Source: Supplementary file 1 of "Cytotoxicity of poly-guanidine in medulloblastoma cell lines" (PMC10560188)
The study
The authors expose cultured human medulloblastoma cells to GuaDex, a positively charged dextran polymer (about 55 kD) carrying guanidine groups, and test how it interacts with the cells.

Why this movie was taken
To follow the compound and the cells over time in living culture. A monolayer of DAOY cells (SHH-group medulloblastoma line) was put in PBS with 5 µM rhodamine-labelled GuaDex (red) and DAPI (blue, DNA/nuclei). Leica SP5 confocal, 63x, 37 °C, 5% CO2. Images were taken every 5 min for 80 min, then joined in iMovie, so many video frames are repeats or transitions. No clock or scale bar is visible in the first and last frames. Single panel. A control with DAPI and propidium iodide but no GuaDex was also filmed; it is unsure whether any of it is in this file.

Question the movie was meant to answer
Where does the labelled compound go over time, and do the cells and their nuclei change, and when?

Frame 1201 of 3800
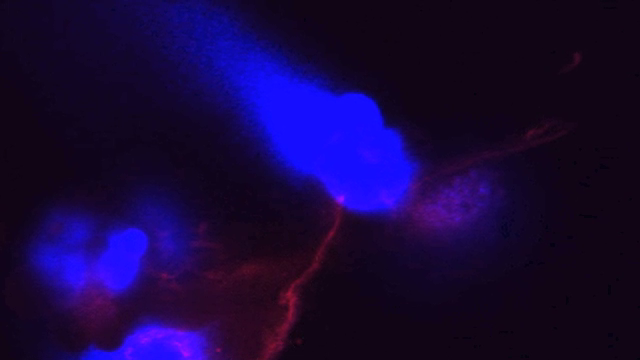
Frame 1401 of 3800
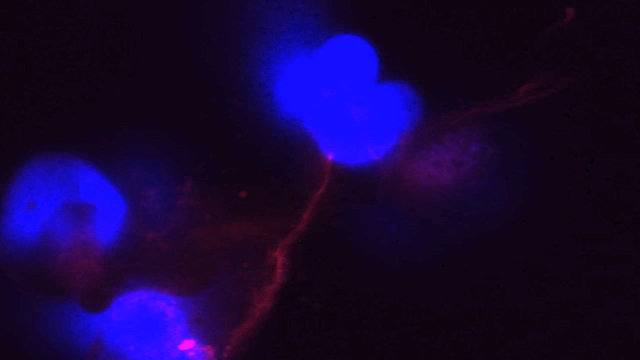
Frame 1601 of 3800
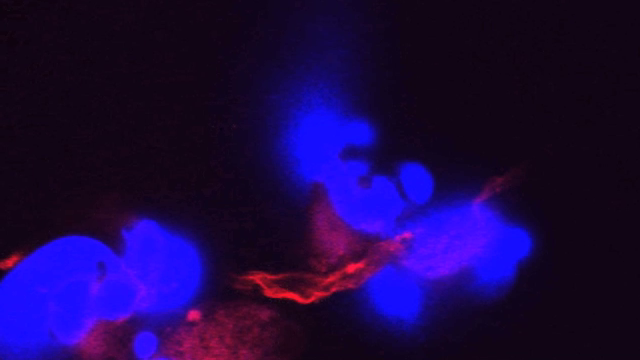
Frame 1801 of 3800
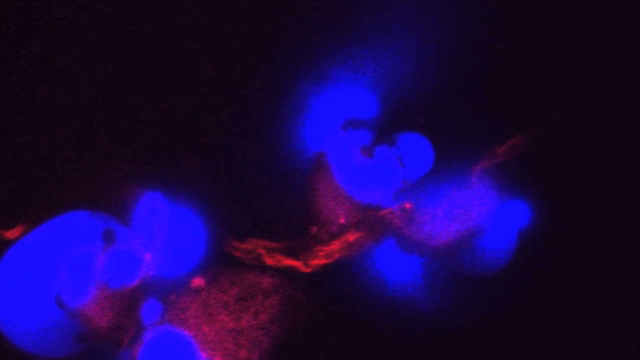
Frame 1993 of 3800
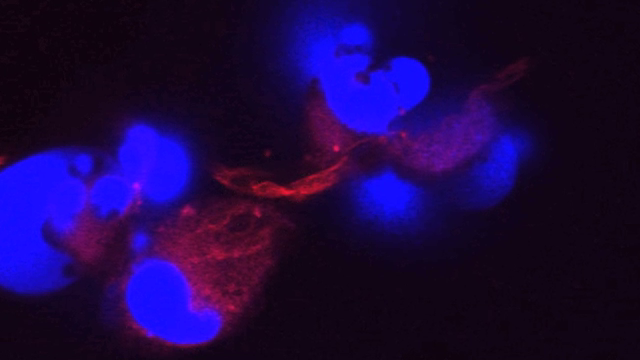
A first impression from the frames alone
A giant DAPI-filled, GuaDex-poor balloon grows from one cell while GuaDex-ringed nuclear bodies remain at its base. Seen: haze beside the bright lobes becomes a C (1301), a horseshoe around labelled cytoplasm (1401), then a smooth body far wider than the nuclei (1517-1801). Rhodamine rings surround separate round DAPI bodies at its base. The texture stays uniform when DAPI is no longer saturated (2167-2201). Inference: a plasma-membrane bleb holding dissolved nucleic acid, driven by osmotic swelling after membrane injury. Blebs are usually drawn as clear fluid, so one stained as strongly as a nucleus could easily be scored as a swollen nucleus. The alternative is a nucleus that itself swells, with lobes left behind. Focus shifts contribute, but the cord looks similar across the 1301-1401 change.

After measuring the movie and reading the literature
A DNA-dye-filled balloon grows beside the nucleus
In dying tumour cells in one movie, a large smooth balloon filled with DNA dye bulges out of the cell while, in two of three such cells, a nucleus outlined by the labelled compound stays normal-sized beside it, so an apparent increase in nuclear size may really be a surface bleb holding dye-binding material.

What cannot be shown comes first. There is one movie, no identifiable control, and no membrane, lamin or DNA-specific label, so the balloon's membrane, its content and its cause are all inferred.

The large blue body is nevertheless real. In the left cell, haze beside bright lobes becomes a C, a horseshoe, then a smooth sphere. Fitted radii are 38, 38, 48, 61 and 78 pixels in successive stills. The file is a slide show with zoom and focus jumps, but one well-registered pair grows by a quarter in radius, and earlier stills at roughly similar focus show only lobes. Haze before frame 1201 may be the early balloon out of focus. Three of about five cells make such balloons.

The labelled compound supplies the anatomy. In two of the three cells, GuaDex strongly rings a nuclear-sized body that stays beside the balloon (62-66 on the ring against 30-36 inside in cell 1; about 50 against 28 in cell 2), whereas the balloon edge is only a few grey levels above its interior. A swollen nucleus should carry its ring outward. The third balloon shows neither a separate ringed nucleus late nor a measurable rim, so the claim is weaker there. Once unclipped, the first balloon is even to 3-4% and nearly free of GuaDex.

One nucleus then changes. The same ring, with the same bright spot on its edge, is in focus at six stills; inside it blue is clipped at 1954 and 2052, reduced to a small bright remnant at 2150, and nearly gone by 2654 (medians 255, 255, 163, 72, 66, 52), while the adjacent balloon stays at 206-169. This is one nucleus only. Against a simple transfer into the balloon: the balloon was already full-sized beforehand and fades rather than brightens, and cell 2's nucleus keeps its dye beside its own bright balloon. RNA from the cytoplasm, DAPI displacement, DNA degradation and bleaching remain open. Light damage and PBS cannot be separated from GuaDex.

The source paper cites this movie for blebs and 'eventually increasing nuclear volume', apparently counting the balloon as nucleus; none of its three figures shows the balloon. The nearest opened paper is 'bubbling death', where nuclear material enters one large bubble, there held to be gas and retarded at 37 C. Necrotic blebbing is ordinary. What is left is a new case: a dye-filled balloon that DAPI area alone could misscore as nuclear swelling, and one in-place emptied nucleus.

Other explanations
1) The nucleus itself swells (about 0.1 in cells 1-2, up to 0.4 in cell 3). For: balloon as blue as a nucleus where clipped; source text reports increased nuclear volume; no separate ring seen late in cell 3. Against: in cells 1 and 2 complete nuclear-sized rings remain, far stronger than the balloon edge.
2) Focus or zoom only (about 0.05). For: focus jumps; haze at 1051-1156 may be the balloon out of focus, so onset may precede 1201. Against: registered pair grows 26% in radius; similar earlier planes lack it.
3) DAPI bound to cytoplasmic RNA or another polyanion, little nuclear DNA (about 0.5). For: balloon is full before the nucleus visibly empties; cell 2's nucleus keeps its dye (about 211) beside a bright balloon (250) at 3697. Against: nothing decisive.
4) The nucleus darkens because DAPI is displaced by the polycation, DNA is degraded, or dye bleaches, not because contents moved: open (about 0.5). The picture also dims overall at 2150, but the nucleus falls below its own cytoplasm while the balloon does not, so dimming alone is insufficient.
5) 405 nm/DAPI light damage or PBS stress rather than GuaDex as the cause: cannot be excluded.

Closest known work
NEAREST: PMC4480731 (opened), 'bubbling death' after UV/cold shock. Same: one large irreversible bubble per cell, nuclear EGFP and nucleoli released into it, no annexin flip. Differs: described as gas-filled, retarded at 37 C, DAPI/PI uptake after bubbling. LEFT AS NEW: a DAPI-filled balloon at 37 C in GuaDex-treated cells, and one GuaDex-ringed nucleus losing its blue in place.
PMC10560188 (source, opened): same event, apparently read as increased nuclear volume. PMC6138659 (opened): NETosis, chromatin swells through a torn lamina up to the plasma membrane; neutrophils, self-similar swelling, no side balloon. PMC3206950 (opened): large cytoplasmic blebs trap discrete chromatin buds on a stalk; not uniform filling. PMC4372376 (opened): oncosis/necrosis with large plasma-membrane blebs and karyolysis; bleb nucleic-acid content not addressed in passages read. PMC9098561 (opened): GuaDex on fixed glioma cells, nuclear perforation and collapse. PMC12904361 (opened): chromatin streams piercing both membranes in neurons.

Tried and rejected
Registration of all stills to one scale: weak across focus jumps (NCC 0.17-0.5), only better pairs used. Balloon/nucleus brightness before 2150: both clipped. Lower nucleus as a second emptying case: 226 at 2150, 69 at 2255, back to 138-145 at 2451-2654, so plane or gain explains it; not counted. Cell 2's nucleus: does not empty. A rim on the third balloon: not found. My first 2150 value for the emptying nucleus: misplaced, replaced. Absolute timing: no clock. Ten literature searches used; no exact match in openly licensed papers.

